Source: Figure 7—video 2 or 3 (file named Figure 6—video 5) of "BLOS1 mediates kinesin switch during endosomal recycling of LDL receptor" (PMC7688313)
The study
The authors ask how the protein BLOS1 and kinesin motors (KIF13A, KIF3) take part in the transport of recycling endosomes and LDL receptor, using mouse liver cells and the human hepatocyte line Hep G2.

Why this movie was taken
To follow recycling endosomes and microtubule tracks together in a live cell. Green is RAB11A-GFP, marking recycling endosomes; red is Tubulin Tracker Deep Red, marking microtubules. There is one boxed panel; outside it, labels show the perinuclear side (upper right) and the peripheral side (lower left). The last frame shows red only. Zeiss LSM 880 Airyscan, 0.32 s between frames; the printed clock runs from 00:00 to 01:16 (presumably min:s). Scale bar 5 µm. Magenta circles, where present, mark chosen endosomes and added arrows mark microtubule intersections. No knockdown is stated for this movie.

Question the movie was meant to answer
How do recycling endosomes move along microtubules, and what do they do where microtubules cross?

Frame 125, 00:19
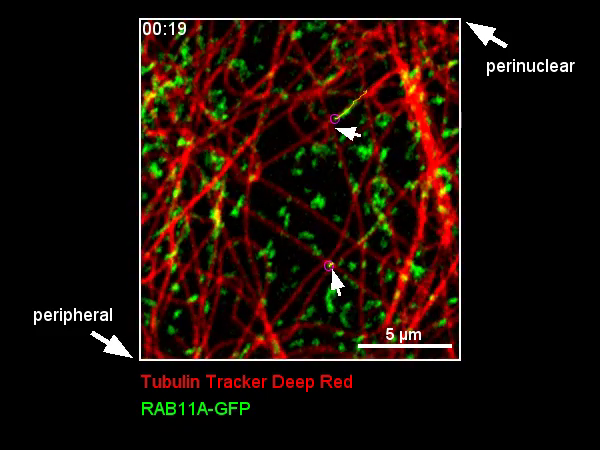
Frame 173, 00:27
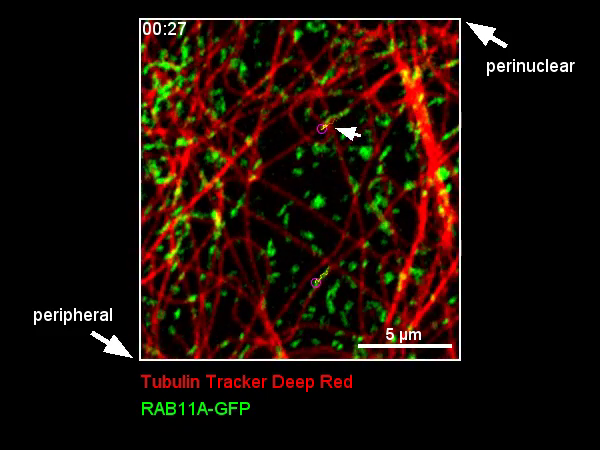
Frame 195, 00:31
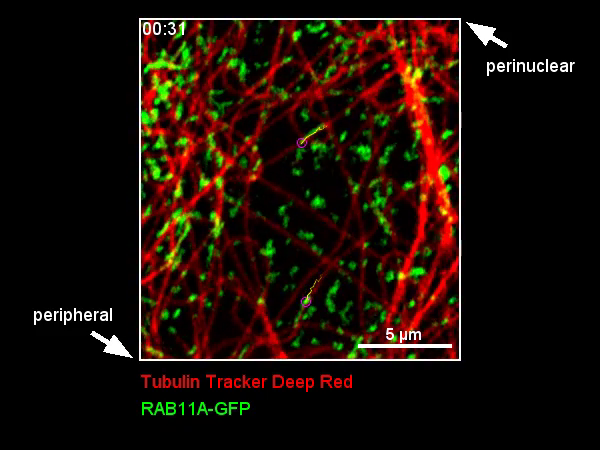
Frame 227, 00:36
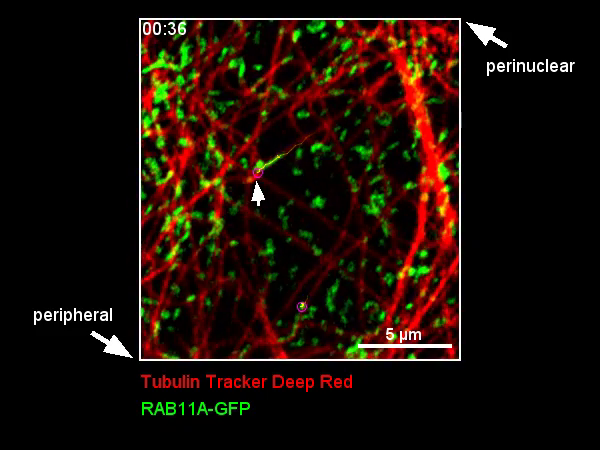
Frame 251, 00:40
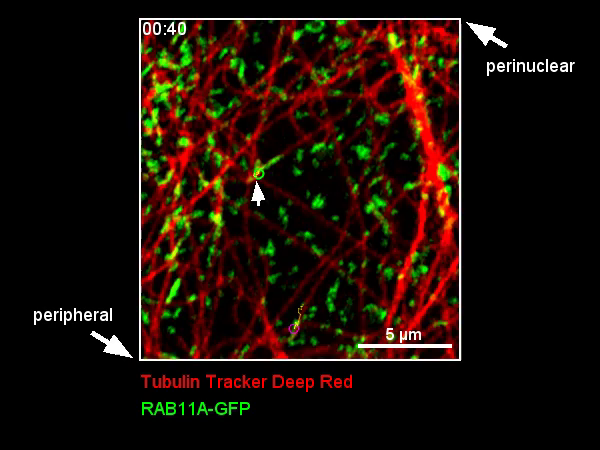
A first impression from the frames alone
A RAB11A tubule overtakes a compact carrier, whose motion changes as the tubule arrives and leaves. Seen: a thin segment about 2 µm long leaves the looped group and slides through both crossings. The first carrier, held there for about 9 s, speeds up about when the tubule reaches it (00:24-00:25) and nearly stops as the tubule's rear passes (about 00:32). The carrier later dashes up to the rear of the stalled tubule. Inference: the two may be briefly linked and share motors ('hitchhiking' is known for other organelles in other systems), or the tubule may displace a restraint. In either case one recycling endosome would be controlling release of another. This is one case, and the carrier had begun creeping at about 00:22 before full contact, so coincidence is possible.

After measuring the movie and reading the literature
A passing endosome tubule may tow another
In one encounter in one liver cell, a small recycling compartment parked where microtubules cross moved off as a longer one arrived, travelled about 2 micrometres while overlapped by it and stopped as its tail left, but it began creeping just before visible contact and no second clear case was found.

The decisive tests are missing: two-colour imaging of both objects, bridge or z imaging, and statistics over many encounters. What follows is 1 encounter in 1 cell.

Recycling endosomes often halt where microtubules cross. Here a compact RAB11A carrier, the lower circled object, sits at a crossing from about 12 to 22 s, drifting at 0.03 um/s. A thin RAB11A tubule, about 2 um long and unmarked by the authors, approaches from the cell-centre side. I used the red-only replay, which carries identical annotations, to remove circles, trails and arrows from the green signal.

The reported sequence is there. The carrier creeps from about 22.6 s (0.13 um/s), runs from about 25 s (0.25-0.33 um/s) and stops at 31.7 s. Green inside the circle rises at about 25.3 s, as the tubule overlaps it. A segment emerges ahead at about 27 s and its rear clears the carrier at about 32 s. Between 36.5 and 38.2 s the carrier dashes to the stationary tubule's rear. Frame drift is negligible.

Cause is untested. Several measurements speak against towing. Creep starts 2-3 s before resolved overlap, when the nearest unmasked tubule signal is about 0.5 um from the carrier's centre. The carrier had moved at about 0.34 um/s before its pause, ahead of this tubule's arrival. The tubule slides past, so there is no rigid link, and both halt near another junction. The dot is somewhat brighter afterwards (p = 0.017), so identity through the overlap is not proved. In favour, brightness at the circle is about carrier plus tubule, and two static dots near the route are not carried along.

I weigh brief coupling at about 40%, independent resumption 38%, fusion, scission or identity swap 17%. The circular-shift p of 0.012 used a window chosen afterwards. In a survey 41 of 44 encounters showed no large displacement; the 3 that did, against 2% of quiet windows, give p about 0.08, and circled objects were masked. Fig 7 videos 2 and 3 as supplied look like one recording and gave no clear repeat.

The paper reports pausing and passage at crossings and credits KIF13A, KIF3 and BLOS1; the text and the two figures I viewed, 6 and 7, do not discuss this encounter. The nearest opened result is RAB11 kiss-and-run with sorting endosomes; hitchhiking is known for other cargoes (abstracts). The event is real; that one endosome releases another is not shown.

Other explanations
1. Independent resumption plus coincidence, with both meeting the same obstacle near 32 s: about 38%. For: creep precedes overlap; the carrier moves at the same speed before its pause and faster afterwards; the paper reports that pausing at crossings and then moving on is usual. Against: run and overlap match at both ends.
2. Fusion then scission, or an identity swap (the tracker follows a bright part of the tubule, and the dot left at 32 s is a shed piece): about 17%. For: interior brightness roughly triples, so identity during 25-31.7 s is not independently resolved; the dot left afterwards is somewhat brighter than before (p = 0.017; mean 54 before, 86 at 33-36.5 s). Against: a dim compact dot is present before and after, and additive brightness fits simple overlap.
3. The tubule, or a shift of the crossing, frees a steric block without linkage: about 5%. The measured local shift (0.08 um or less) comes only after about 29 s, well after departure; red dye cannot show small changes.
Excluded: stage drift, and the drawn trail being mistaken for a tubule (the tubule lies outside the trail mask and runs ahead of the circle).

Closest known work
Nearest opened: PMC9359993 (passages), FERARI-dependent kiss-and-run of RAB11 vesicles with SNX1 sorting endosomes in worm and HeLa cells. Same: a transient meeting of a RAB11 vesicle with a tubular endosome, then parting. Differs: partner is a sorting endosome; readout is docking and cargo transfer.
PMC7688313 (opened): same movie series, pause and passage at crossings; endosome-endosome encounters not treated in the parts read.
PMC9845747 (opened, passages): review of endosomal motors and KIF13A/KIF3 tubulation; the passages returned do not report this encounter.
PMC9081326 (opened, passages): KIF13A review; tubule extension, no co-transport found.
PMC6890474 (abstract only): RNA granules hitchhike on lysosomes through annexin A11. One cargo carried by another, but not two recycling endosomes.
PMC9882315 (abstract only): fungal Woronin bodies and peroxisomes hitchhike on early endosomes. Same principle, different organelles and organism.
Balint 2013 and Verdeny-Vilanova 2017: known only through the source paper's citations, not opened.
Left as possibly new: two RAB11A endosomes moving together away from a crossing, seen once.

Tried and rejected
I first took the UPPER circled object for the 'first tracked carrier'. There the circle marks the leading tip of one elongated endosome and no separate carrier is seen. That would have given a false refutation; the lower object appears first and fits the description. The upper case shows that a circle need not mark a whole compact vesicle. The automatic edge finder in a check merged the tubule with the carrier or arrow at 22.4-27 s, so those front values were discarded in favour of the kymograph and masked sheets. The before/after brightness test (p = 0.017) runs against an unchanged carrier, but masking and neighbouring signal affect it, so it was not used to claim transfer. The encounter survey was underpowered, blind to circled objects, and did not show a general effect.

